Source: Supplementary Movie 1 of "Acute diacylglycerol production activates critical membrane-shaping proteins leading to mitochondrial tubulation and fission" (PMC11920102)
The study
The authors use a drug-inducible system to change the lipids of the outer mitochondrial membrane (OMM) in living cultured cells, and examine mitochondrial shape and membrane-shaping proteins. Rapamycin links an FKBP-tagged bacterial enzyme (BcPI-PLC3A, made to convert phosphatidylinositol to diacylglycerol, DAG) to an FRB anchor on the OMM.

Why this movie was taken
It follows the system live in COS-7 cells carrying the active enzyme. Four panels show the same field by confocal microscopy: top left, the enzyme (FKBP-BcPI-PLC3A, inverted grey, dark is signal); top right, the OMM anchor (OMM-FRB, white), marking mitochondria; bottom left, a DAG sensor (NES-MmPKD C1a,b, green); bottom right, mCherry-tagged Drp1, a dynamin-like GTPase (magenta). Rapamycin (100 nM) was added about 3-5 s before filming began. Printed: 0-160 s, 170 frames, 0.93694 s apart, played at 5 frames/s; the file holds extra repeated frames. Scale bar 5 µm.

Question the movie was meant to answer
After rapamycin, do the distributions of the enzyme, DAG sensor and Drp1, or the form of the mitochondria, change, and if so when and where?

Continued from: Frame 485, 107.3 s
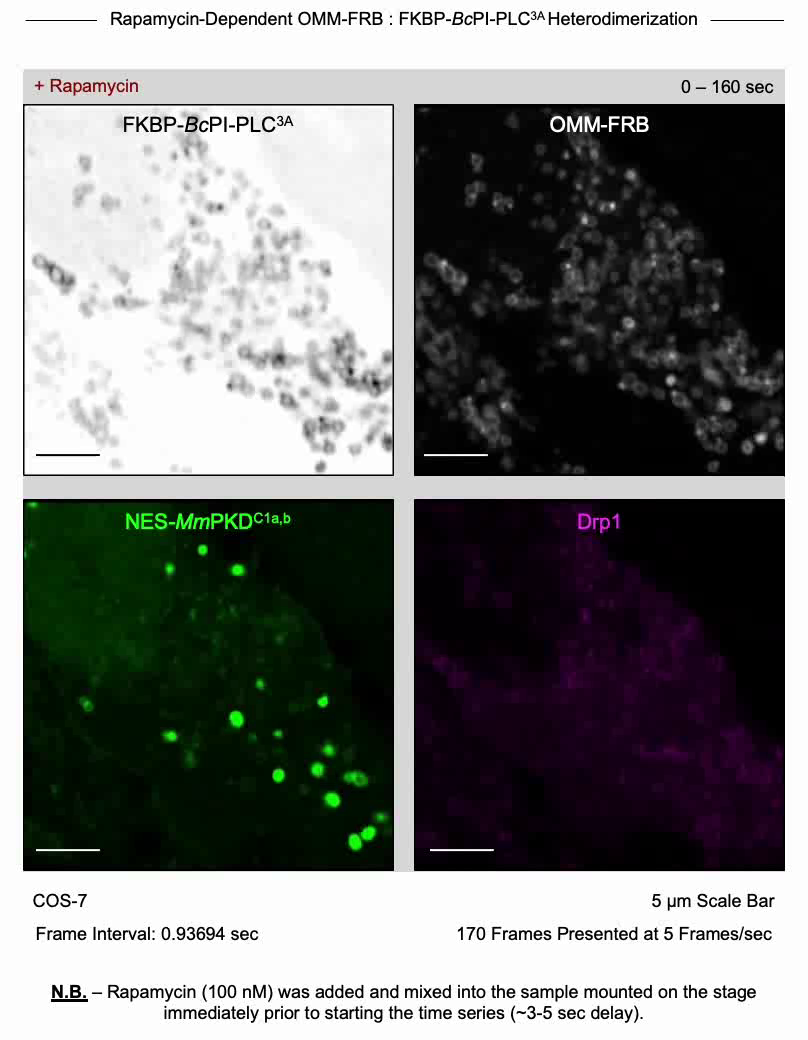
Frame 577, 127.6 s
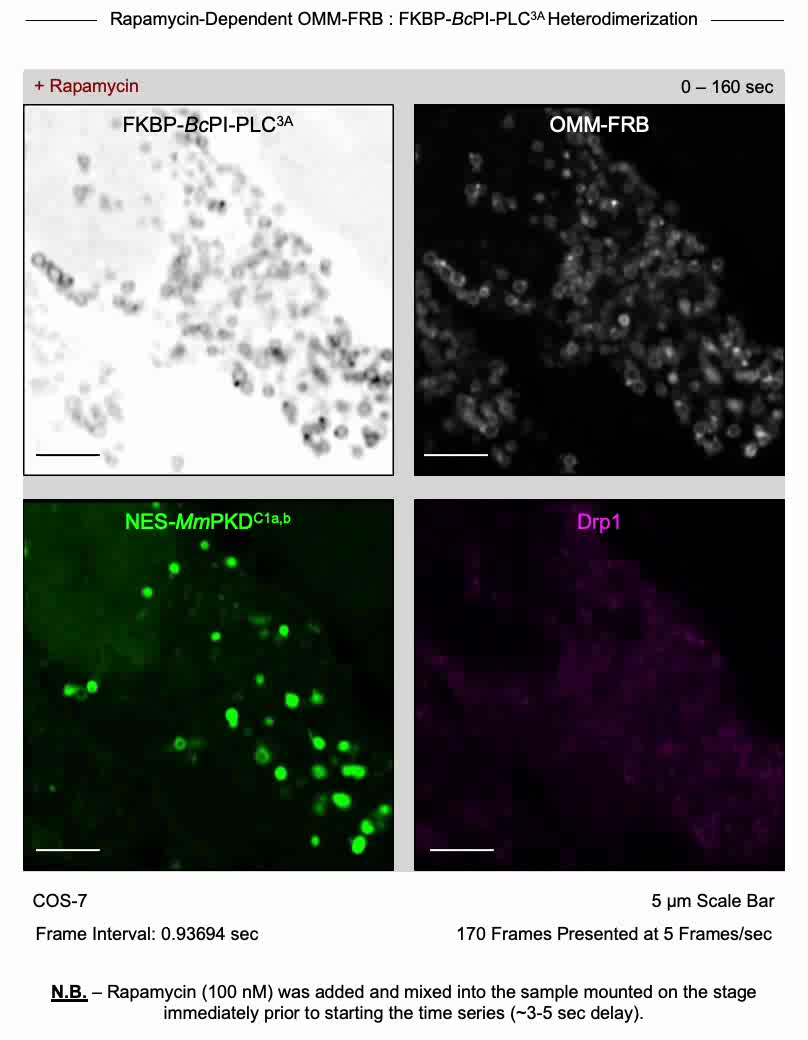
DAG capture is spreading to more rounded mitochondria as separate, local events. Bright DAG-sensor bodies rise by roughly half: one joins in the right interior by 114 s, a pair in the left-hand process over 114-121 s, and others at the upper end and upper interior by 124-128 s. Several appear first as rings, and one in the upper interior goes from ring to filled spot within about 3 s, strengthening the case for an OMM coat that then saturates the display. Separated mitochondria cannot share lipid by diffusion along one membrane, which may explain why bright ones sit beside unlit ones that also carry PI-PLC. The cytosolic sensor pool falls by about another quarter, so competition for free sensor may add to the contrast.

Capture is not always lasting: a left-interior body stretches, fades by about 121 s, and a ring appears nearby at 128 s. Lost DAG or movement through focus could explain this.

Clumped mitochondria resolve into more separate rings, especially at the lower right, while the enzyme stays bound. Drp1 remains largely diffuse, without visible gathering at lit bodies.

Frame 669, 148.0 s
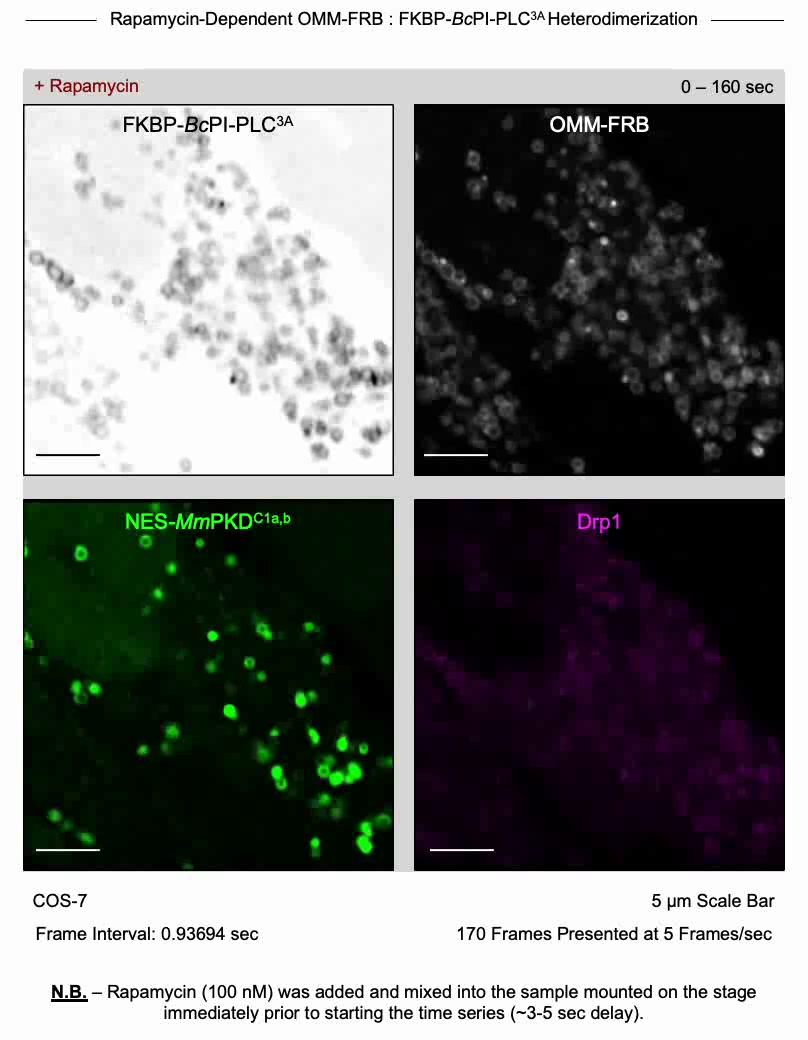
DAG capture is now reaching mitochondria that had stayed dark, including those in the lower-left cell, where the PI-PLC signal is weaker. A sensor-positive body appears at that cell's edge by 134-138 s and several more by 148 s; less enzyme, and so slower DAG production, may explain the delay.

The clearest case is a mitochondrion beside or over the probable nucleus. It was already round and carrying enzyme at 127.6 s, then gains a faint sensor ring at 138 s that is clear by 141 s and matches its OMM-FRB outline. Here, at least, rounding and enzyme arrival preceded detectable sensor capture. More rings appear at the upper end and in the interior by 145-148 s, supporting an OMM coat.

A ring in the right interior fades without filling, so filling is not inevitable; lost DAG or focus could explain this. The mitochondria remain separate rings with PI-PLC bound, without regaining tubules, and Drp1 stays diffuse with no gathering at newly lit bodies.

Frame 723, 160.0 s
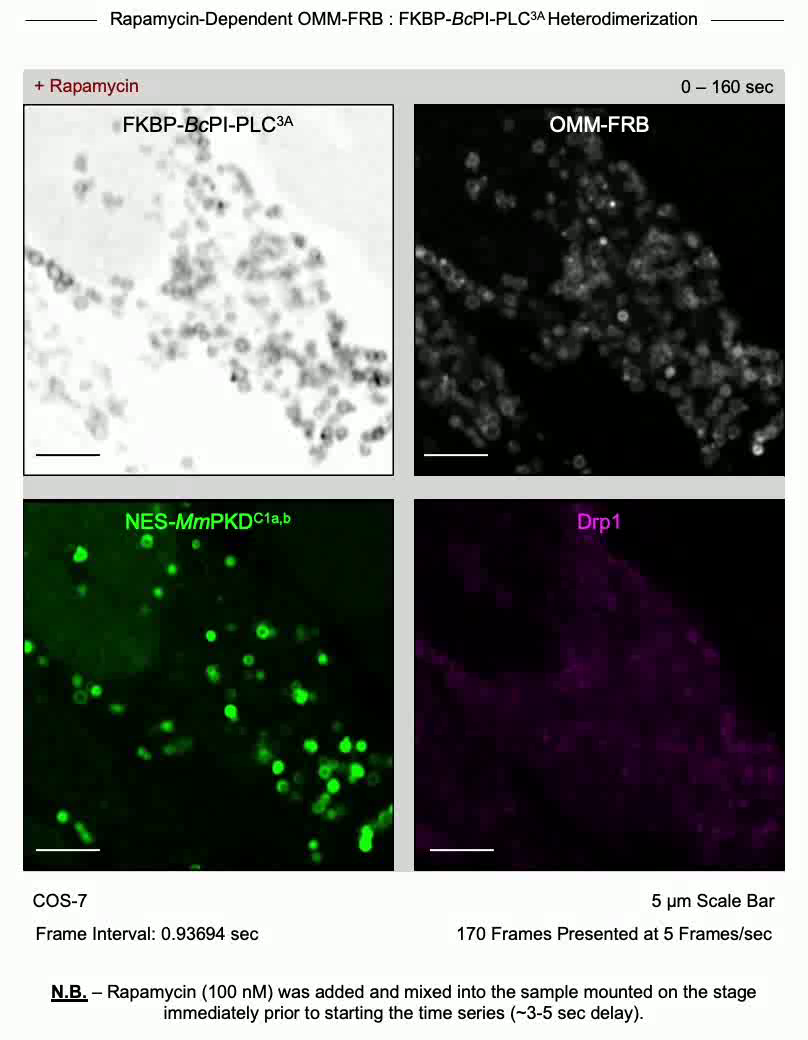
DAG capture is still spreading one mitochondrion at a time, though gains over these 12 s are modest. A second body beside or over the probable nucleus, already round and carrying PI-PLC at 148.0 s, gains faint sensor signal from about 154-156 s. Its neighbour's ring thickens and partly fills. Another body lights up along the left-hand process by 158-160 s, and one in the lower-left cell brightens. A ring in that process meanwhile dims, so DAG loss or movement out of focus may offset some gains.

The mitochondria remain short, round and enzyme-bound, with no return of tubules, and Drp1 stays diffuse without gathering at lit bodies. Lit and unlit mitochondria carry about the same amount of enzyme, so enzyme dose does not decide which ones capture sensor strongly.

Overall, enzyme arrival and a weak sensor trace on mitochondria come first, within seconds, and most Drp1 puncta are lost over the first 15-30 s. Rounding and division follow from about 27-37 s while enzyme is still accumulating, then strong, patchy DAG capture. Drp1 sat at one tubule bend before it parted there, so an early role in division is plausible. Without an inactive-enzyme control here, this movie cannot separate DAG gain from PI loss as the cause.

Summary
Rapamycin links the cytosolic PI-PLC to its OMM anchor, where it should cleave phosphatidylinositol (PI) and leave DAG. Some enzyme is probably already captured at 0 s. By 10 s it clearly traces peripheral mitochondria, and its contrast keeps rising to a plateau near 90 s: half the rise comes by about 27 s in the lower-right periphery but only by about 50 s in the interior. From the first 2-10 s the DAG sensor also follows mitochondria weakly, first in the bundle and periphery, then more clearly in the interior by 30-60 s. Drp1 loses most bright puncta over the first 15-30 s. In the lower right, a tubule parts at about 27-30 s at the bend where a Drp1 punctum had sat until about 25 s. Rounding begins at the cell margin by about 37 s, rings about 1 µm across are clear at the lower right by 53 s, and by about 107 s nearly all mitochondria are short or round. They stay so to 160 s.

One mitochondrion captures sensor strongly at 36-44 s before apparently leaving focus. Sustained capture starts at about 65 s and then coats one rounded mitochondrion after another, some passing from ring to filled spot, from about 6 bodies at 87 s to some three dozen at 160 s. Meanwhile the cytosolic sensor falls to about a third.

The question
All three probes redistribute and the mitochondria change form. The order is enzyme arrival with weak OMM sensor capture (0-10 s), loss of Drp1 puncta (mostly 5-30 s), division and rounding from the margin inward (about 27-66.5 s) while enzyme still accumulates, and strong, patchy DAG capture (65-160 s). Compression exaggerates the Drp1 step near 10-15 s, but the puncta do not return, the total Drp1 signal changes little, and the paper's enlarged view of the lower-right region shows the same loss. Drp1 lay at one later break, which supports an early role in division; it does not gather at rounding bodies. In the paper's Drp1-null HeLa cells after 15 min with the same enzyme, rounded bodies coexist with remaining tubules, so rounding does not need Drp1 while complete division probably does. Without an inactive-enzyme control here, this movie cannot show that DAG, rather than PI loss, drives the changes.

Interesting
First, neighbouring mitochondria differ sharply in sensor capture at 160 s although lit and unlit ones carry equal enzyme. The cytosol has darkened, so limited sensor may favour mitochondria that bind it first; uneven PI supply or DAG removal is the alternative. The pattern is secure, the cause a guess. Vary sensor expression and image ER contacts.

Second, the resting sensor puncta are no longer evident at their original sites by 160 s, while the probable nucleus keeps most of its diffuse sensor. OMM DAG may outcompete the resting pool for sensor, and slow nuclear exit may protect the nuclear pool. Moderately sure of the loss, unsure of the cause. Use Golgi and nuclear markers and a second DAG probe.

Third, the weak early sensor trace fades from the bundle after about 10 s and from the lower right after about 35 s, as mitochondria there go on to round. Bleed-through from OMM-FRB or enzyme would not fade while those signals hold or rise. DAG may be made everywhere early and then removed or moved on, as in other work where OMM-anchored PI-PLC gave only transient DAG (PMC7054989), or sensor may be drawn away later. The weak trace and its fading are fairly secure, but an untreated baseline is missing. Test with a pre-rapamycin recording, inactive enzyme and DAG kinase inhibition.

